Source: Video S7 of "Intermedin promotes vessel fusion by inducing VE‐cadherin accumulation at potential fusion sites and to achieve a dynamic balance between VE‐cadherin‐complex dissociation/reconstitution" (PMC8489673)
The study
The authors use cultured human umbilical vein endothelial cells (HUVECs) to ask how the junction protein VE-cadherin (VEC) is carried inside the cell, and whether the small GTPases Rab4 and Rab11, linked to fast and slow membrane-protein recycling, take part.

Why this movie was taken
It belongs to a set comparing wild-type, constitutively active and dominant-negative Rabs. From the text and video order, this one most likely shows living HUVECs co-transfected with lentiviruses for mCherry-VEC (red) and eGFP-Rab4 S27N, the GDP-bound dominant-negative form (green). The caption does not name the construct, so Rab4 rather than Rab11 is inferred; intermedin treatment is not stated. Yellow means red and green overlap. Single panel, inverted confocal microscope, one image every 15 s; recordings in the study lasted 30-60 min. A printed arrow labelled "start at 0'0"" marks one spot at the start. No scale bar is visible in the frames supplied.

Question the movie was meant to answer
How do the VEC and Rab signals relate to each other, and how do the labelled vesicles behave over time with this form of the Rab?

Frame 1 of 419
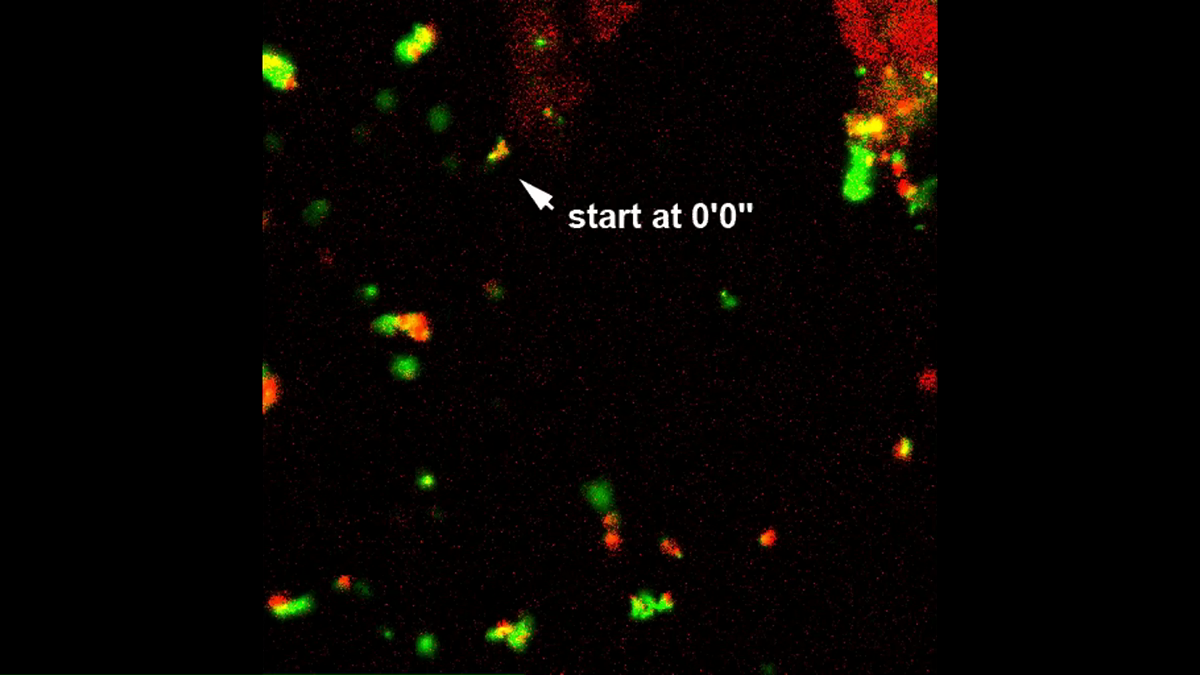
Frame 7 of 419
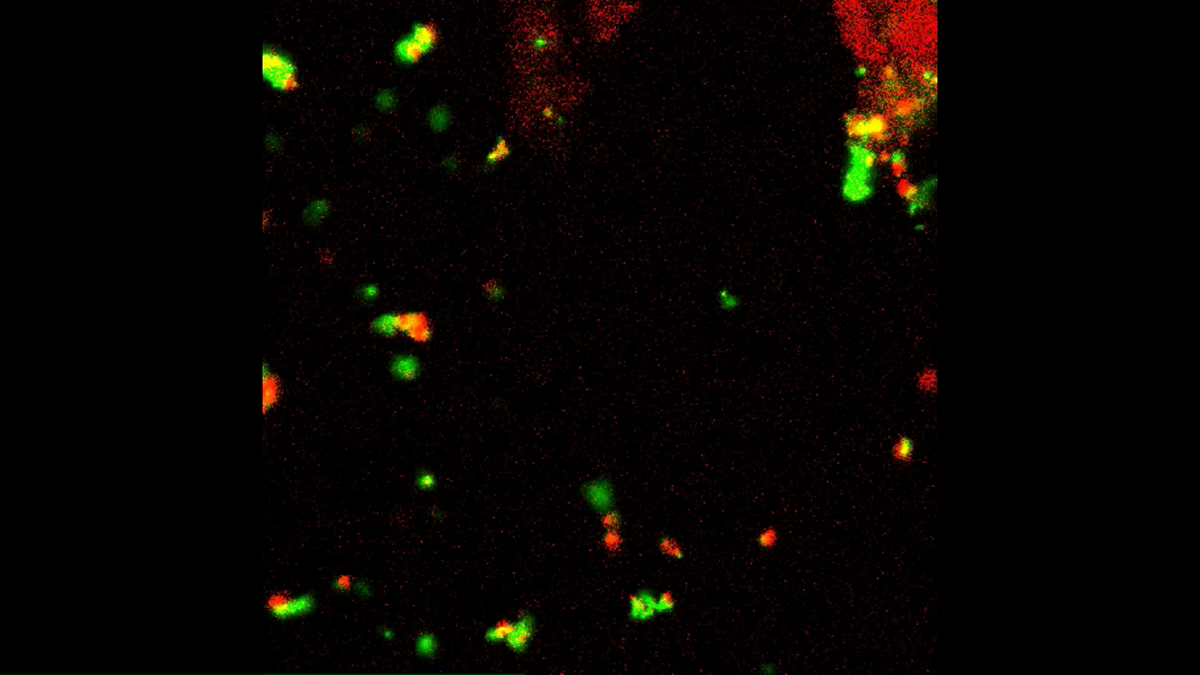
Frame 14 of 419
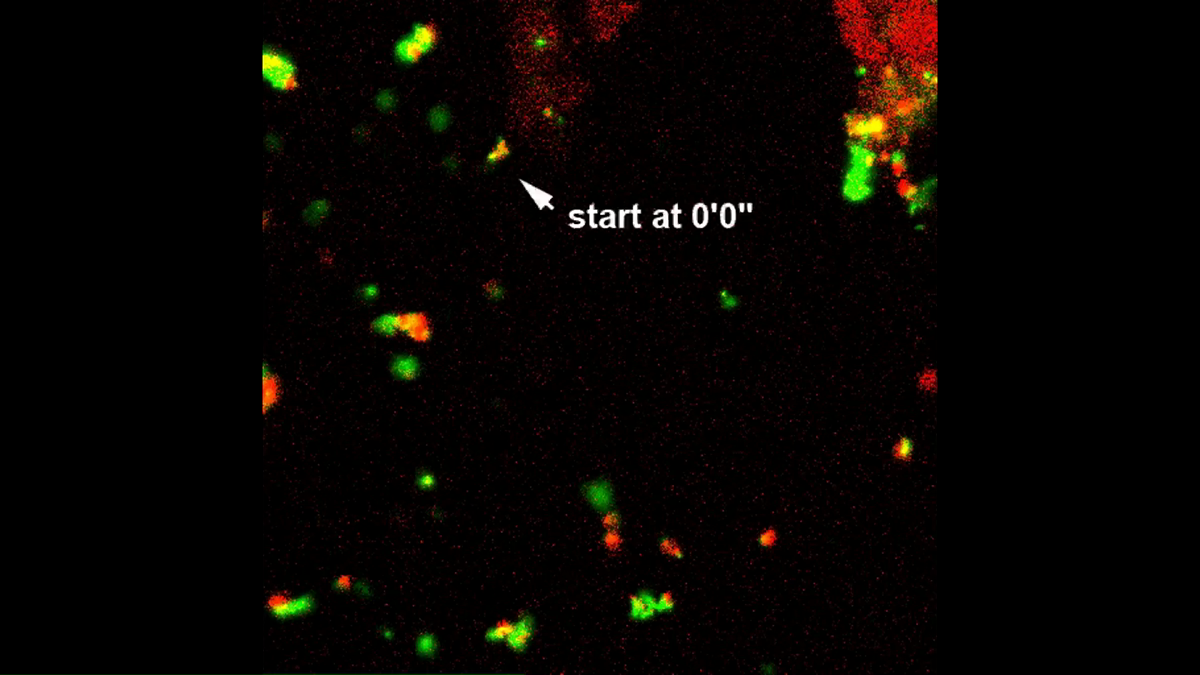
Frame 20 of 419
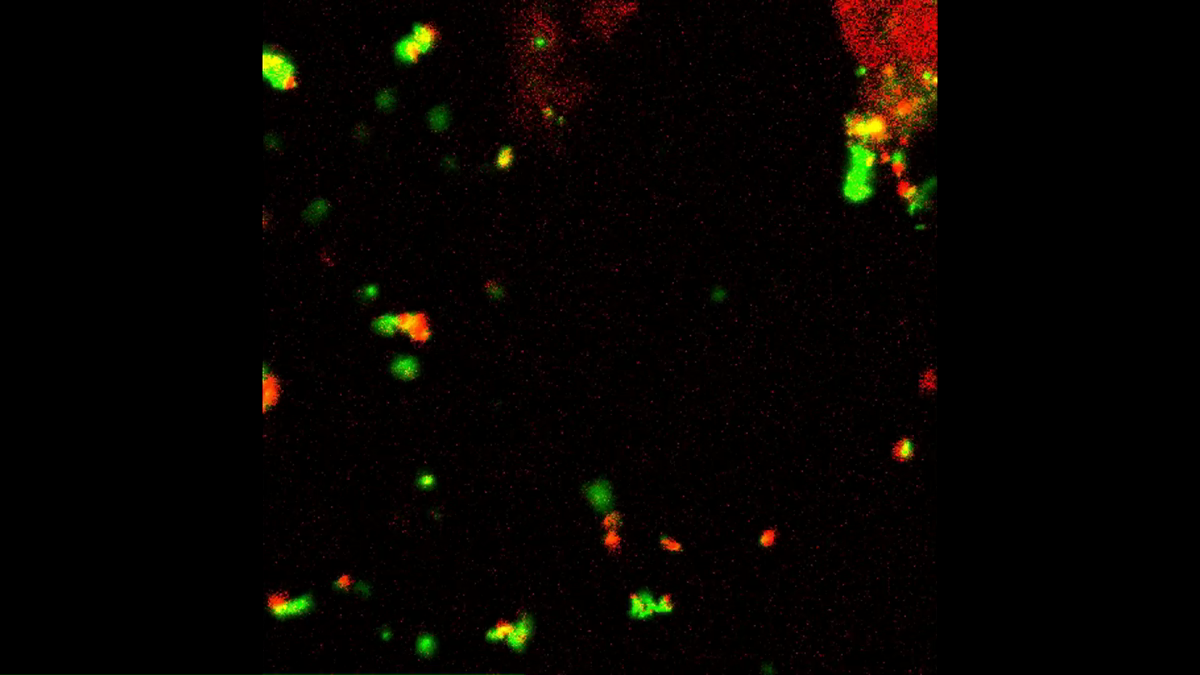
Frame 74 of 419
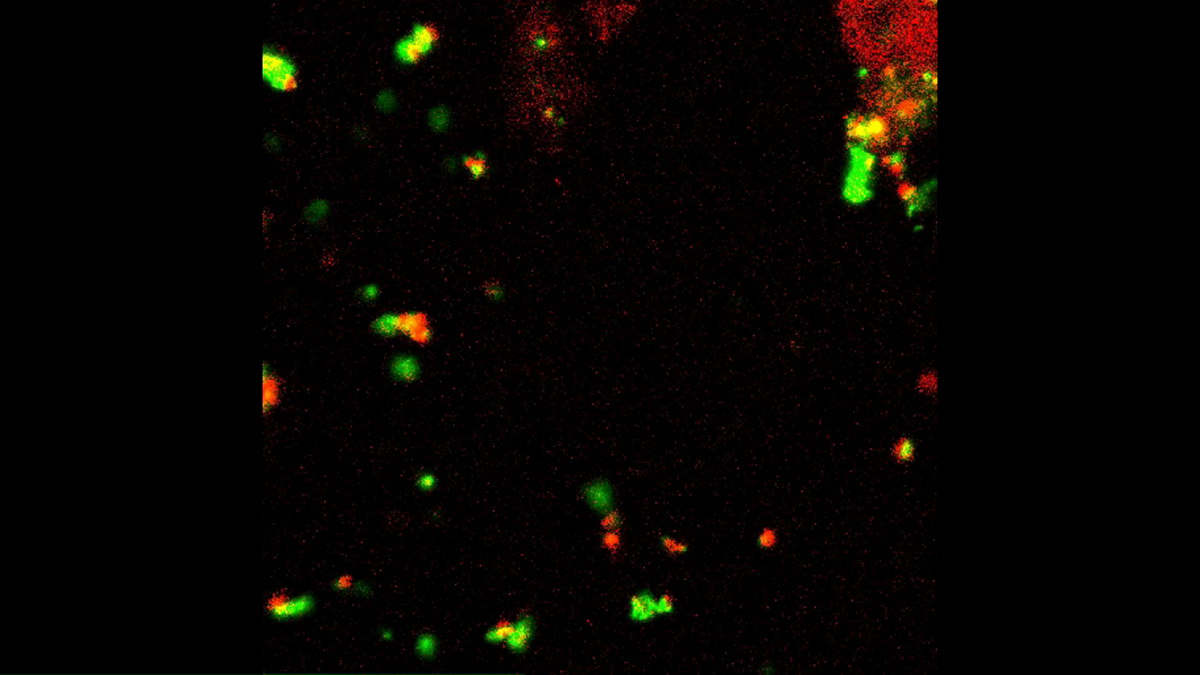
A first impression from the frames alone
No visible diffuse Rab pool accompanies a presumed GDP-locked Rab, even over VEC-rich cell areas. GDP-bound Rabs are generally extracted by GDI and should leave a cytosolic haze. The frames show Rab almost only in compact bodies. The broad VEC area at the upper edge has no obvious Rab haze away from its puncta, and the space between bodies is near background. Possible readings (inference): the mutant is trapped on membranes or in aggregates, the construct is not S27N, the VEC areas belong to cells not expressing Rab, or the bodies lie outside cells. Any of these changes what the movie says about Rab4.

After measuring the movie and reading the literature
Scant diffuse Rab signal, but cause untestable here
Spread-out green Rab signal is scarce in this movie but not wholly absent, and since normal-Rab sister movies also have VE-cadherin areas nearly without green and no whole green-filled cell is in view here, the movie cannot show how inactive Rab4 is distributed.

A Rab locked to GDP is expected to be drawn off membranes by GDI and leave some soluble signal. The reader saw none in this movie and listed possible causes. The decisive tests, raw images with cell outlines, FRAP and fractionation, cannot be run here. The field is the Rab4Neg row of Fig. 7H, so the label is the paper's own.

The gap is largely seen in the displayed data. Boosted green suggests haze over VEC, but the empty blue channel rises equally, as compression of noisy red does in simulation. With blue subtracted, 1 of 3 VEC patches has no green above background (-0.38 units), while two have 1.19 and 3.62, or 4-5% of their red. The 1.19 largely reflects dim puncta. The right-hand residue appears in the authors' green panel too; whether it is cytosol, dim vesicles or out-of-focus light is untested.

What it means is unsettled. VEC areas with little green also occur with wild-type Rabs: 7 of 14 patches in S3 and S4 have green at 10% of red or less, and Fig. 7I shows a wild-type VEC body almost without Rab11. So scarce green over VEC is not by itself a sign of a GDP-locked Rab. In S8, the other dominant-negative Rab has a complete perinuclear body in view, and 0 of 36,832 moderately red pixels lack green. S7, a single field, contains no such body.

Evidence against this ordinary reading is real. S7 is the extreme of six movies: all 3 patches lie at 5% or less against 1 of 20 elsewhere, it holds the only green-free patch, and 21% of its moderately red pixels lack green against at most 2.1% in each sister. Gain, expression and display floor are not matched, and patches within a field are not independent, so this ranking cannot be assigned to the mutation. I put sampling, expression, focus and display at about 55%, membrane or aggregate retention at about 25%, and a pool hidden by clipping at about 15%.

Retention would have precedent. GFP-Rab4a S22N, the equivalent residue, lay on a juxtanuclear membrane compartment in HUVECs, apart from VEGFR2. The present authors call it surprising that both negative mutants bound VEC but do not discuss a soluble pool. What remains new is only an uncalibrated hint from one field.

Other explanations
(1) Rab4 S27N held on membranes or in aggregates, about 25%. For: S7 has the lowest green over VEC; GFP-Rab4a S22N, the equivalent residue by established numbering, lay on a juxtanuclear membrane compartment in HUVECs. Against: large green bodies also occur with wild-type and active Rabs; FRAP and fractionation not available. 
(2) A cytosolic pool hidden below the display floor as the main cause, about 15%. For: green clipped near zero; faint residue on 2 of 3 patches. Against: bodies of 28-61 units remain visible, which only limits a bright pool. 
(3) Wrong construct, or bodies outside cells, about 5%. The paper pairs Q67L (short Rab4a numbering) with S27N (long numbering), by established knowledge an inconsistency of naming rather than evidence of a wrong clone. The movie cannot test either. 
(4) Artefact: the apparent haze in boosted green over the middle patches is matched by compression leakage. It explains a false haze, not the absence.

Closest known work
Nearest: PMC4092869 (passages opened; figures not viewed). GFP-Rab4a S22N and GFP-Rab11a S25N in HUVECs localise to a juxtanuclear membrane compartment, distinct from the cargo VEGFR2. Same: GDP-bound Rab4 on membranes in the same cell type. Differs: juxtanuclear and cargo-free rather than scattered bodies overlapping VEC. PMC3880286 (passages opened): HRES-1/Rab4 S27N with Q72L, showing the long numbering; no cytosol measure in what I read. PMC3598704 (passages opened): wild-type and mutant Rabs in HUVEC and CHO cells; passages concern cargo. PMC5107955 (abstract only): GDI removes Rab5 from endosomes, the reader's premise. Left as new: only a weak, uncalibrated remark that S7 has the least green over VEC of six movies.

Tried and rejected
Taking boosted green over the middle VEC patches as real haze: rejected, because blue matches it. My first statement that S4 has green-free VEC patches: withdrawn; red-defined patches show they carry about 1-3 units of green, so the match to S7 is one of degree. The first S4 search had itself selected for low green, hence the red-only redefinition. Red-to-green bleed-through as source of the right-patch residue: disfavoured by its negative spatial relation to red and by the green-free middle right patch, although both signals decline together in time (r = 0.83), as bleaching would also give. Colour-matrix error: disfavoured by G-B near zero at red excess 34-70. Unclipped-chroma reconstruction: about -1 in background, a rough check only. Rings around nuclei include non-cell pixels and were not relied on. Some S3 and S4 patches change over time as bodies cross them; they were kept in the counts.

